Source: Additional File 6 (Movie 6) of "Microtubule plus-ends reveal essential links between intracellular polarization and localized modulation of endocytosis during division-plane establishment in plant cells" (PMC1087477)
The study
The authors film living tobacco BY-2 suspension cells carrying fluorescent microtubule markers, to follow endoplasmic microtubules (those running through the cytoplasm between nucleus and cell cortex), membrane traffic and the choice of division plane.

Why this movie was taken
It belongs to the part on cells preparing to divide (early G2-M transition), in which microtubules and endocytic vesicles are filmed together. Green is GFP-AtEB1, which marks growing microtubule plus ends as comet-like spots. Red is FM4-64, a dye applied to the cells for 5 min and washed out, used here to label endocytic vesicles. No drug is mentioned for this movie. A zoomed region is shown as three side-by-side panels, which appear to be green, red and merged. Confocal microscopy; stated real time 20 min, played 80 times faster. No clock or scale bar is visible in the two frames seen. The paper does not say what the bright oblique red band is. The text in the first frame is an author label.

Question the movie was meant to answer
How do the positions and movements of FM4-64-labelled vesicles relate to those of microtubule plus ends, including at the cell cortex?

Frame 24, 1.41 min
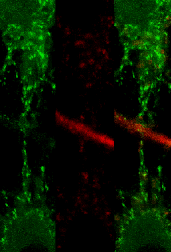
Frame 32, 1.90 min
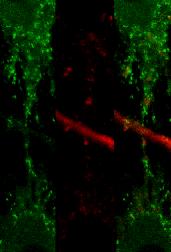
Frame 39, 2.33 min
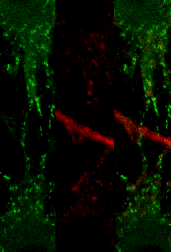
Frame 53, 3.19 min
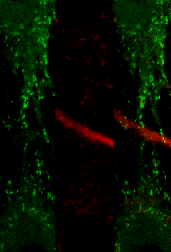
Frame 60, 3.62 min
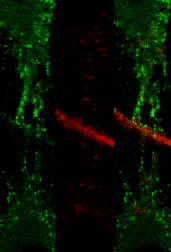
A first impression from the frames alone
Endosomes move inward along strands whose microtubules grow outward, so any microtubule transport would be toward minus ends. Seen and recorded in the notes: comets run from nucleus to boundary, whereas most clearly displaced FM4-64 spots move toward the nucleus (22 of 28), in image directions that are opposite in the two cells. One passes through an almost comet-free strand from about 8.5 to 9.4 min. Known: AtEB1 marks plus ends, and flowering plants lack cytoplasmic dynein, though they have many minus-end-directed kinesin-14s; plant post-Golgi organelles move largely on actin. Inference: the passage through the nearly comet-free strand suggests movement without growing tips, by myosin on actin, by a minus-end kinesin on non-growing microtubules, or by bulk cytoplasmic flow. The direction bias is not explained by the marker background and would give the strand a built-in inward membrane route.

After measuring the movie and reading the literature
Endosomes and nearby cytoplasm both drift inward
In two neighbouring plant cells microtubules grow outward while membrane spots tend slowly inward, a direction the authors already described, but a diffuse green signal in the same strands also drifts inward at about the same speed, so the movie cannot show that motors carry the spots along microtubules.

Tests that cannot be run come first. No neutral particle, actin marker or microtubule-lattice marker was imaged, so the cause of endosome movement is untested here. One test that could be run, whether endosomes and green cytoplasmic signal rise and fall together, supports shared drift in the lower cell (rank correlation 0.79, seven windows) and not in the upper (-0.04).

The movie shows one pair of adjoining tobacco cells. Growing microtubule ends run outward from each nucleus at +5 pixels per frame. FM4-64 endosomes tend the other way. Red is inward in 11 of 14 time windows (5 of 7 upper, 6 of 7 lower). The lower cell is convincing: its displacement grows steadily with lag and 34 of 45 longer tracks go inward. The upper cell, where the finding was placed, is weak: 18 of 33 longer tracks, 7 of 18 at a tighter setting, and a red index not different from zero overall. The reported 22 of 28 is therefore not reproduced there. The strand called almost comet-free has green peaks in all 15 frames counted.

Something besides endosomes also moves inward. With comets suppressed, green signal drifts inward at about 1 pixel per frame in both cells, near the 1.5 of red, in 12 of 14 windows; both colours are inward in 10 of 14 and opposed in 3. It survives masking of red pixels, and simulated comets do not create it, even with 40% growing inward. A dye-free movie, S5, shows it weakly. Whether this green is bulk cytoplasm or slow EB1-bearing structures is inferred, not seen. Strand thinning is suggested by falling green area, but bleaching confounds it.

Other movies give limited support. In S7 the upper strand has weak inward red before and after comets disappear, its lower cell none that is significant. S8 has no net direction and its halves oppose each other. In S7 oryzalin collapses the strands too, as in Figure 3H, so it does not separate motor transport from loss of the path.

The direction is already in the source paper: internalization along these microtubules for this movie, and minus-end movement at telophase. Passive carriage by flow is a recognised alternative in plants. What remains is one measured point in two cells: inward endosome bias is accompanied by inward drift of non-comet green. I commit to flow contributing, at 45%, ahead of myosin transport at 30%.

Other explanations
Active myosin transport on actin, with or without flow (about 30%). For: the paper cites plant endosomal traffic as mostly actin-based; in the upper cell red and green indices do not vary together; the S7 upper strand keeps a weak inward red index after comets vanish, though that strand is also collapsing. Against: actin is not imaged; speed is close to the green drift.
Minus-end kinesin-14 on microtubules (about 10%). For: direction opposite to comets; oryzalin disrupts the routes in the paper. Against: similar drift of non-comet green; weak inward red after comet loss in S7. Oryzalin also collapses strands (Figure 3H), so it does not isolate motor transport.
No real bias in the upper cell, with linking or codec effects (about 15%). For: settings change the sign and three of the four upper spans tested are not significant. Against: the lower cell is inward by both methods, in the opposite image direction, and the boundary moves only about 5 px in 20 min.
Slow EB1-bearing structures, rather than bulk cytoplasm, making the green drift: not excluded; no separate probability given.

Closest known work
PMC1087477 (opened), the source paper, is the nearest: same movie, inward internalization along these microtubules, and minus-end movement stated at telophase. What is left as new is only a measurement: non-comet green drifting inward at about the endosome speed, and the weak upper-cell bias.
PMC13680970 (opened in passages): discusses whether plant organelles move by their own myosins or passively with hydrodynamic flow; same alternatives, different cells (Nicotiana leaf), no EB1.
PMC5852081 (opened by word search; only the abstract was returned): land plants lack cytoplasmic dynein; OsKCH2 is a preprophase-band kinesin-14 moving toward minus ends; a candidate motor, not endosomes.
PMC5827730 (search abstract only, not opened): a kinesin-14 expressed in BY-2 cells; not endosomes.

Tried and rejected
Measurements against my reading: no red-green co-variation in the upper cell with the first red filter (-0.04); red outward and green inward in its first two windows; red-to-green lagged index not significant in the lower cell, 0.007 [-0.008, 0.020]; green S5 drift peaks at different speeds at its two ends and its intervals barely exclude zero; S8 shows no net drift in either colour (red above; green -0.007 [-0.026, 0.012]).
The first band-pass spectrum gave a false slow inward green component from simulated comets alone (0.016 [0.005, 0.027]) and was replaced by a 3-frame median, where comets alone give none in two runs of checks and none inward with 20 or 40% incoming. In simulations a residual comet peak near +4.5 remains that the real data lack, so the simulation is imperfect; I read the sign of the slow component, not exact speed.
A correlation asymmetry over all displacements mixed slow and fast motion.
Absolute speeds were not given: pixel size was not verified and a figure-bar estimate would make comets faster than published.
I first wrote that the refuting condition was met; checks made that too strong, and I lowered the main probability from 60 to 45%.

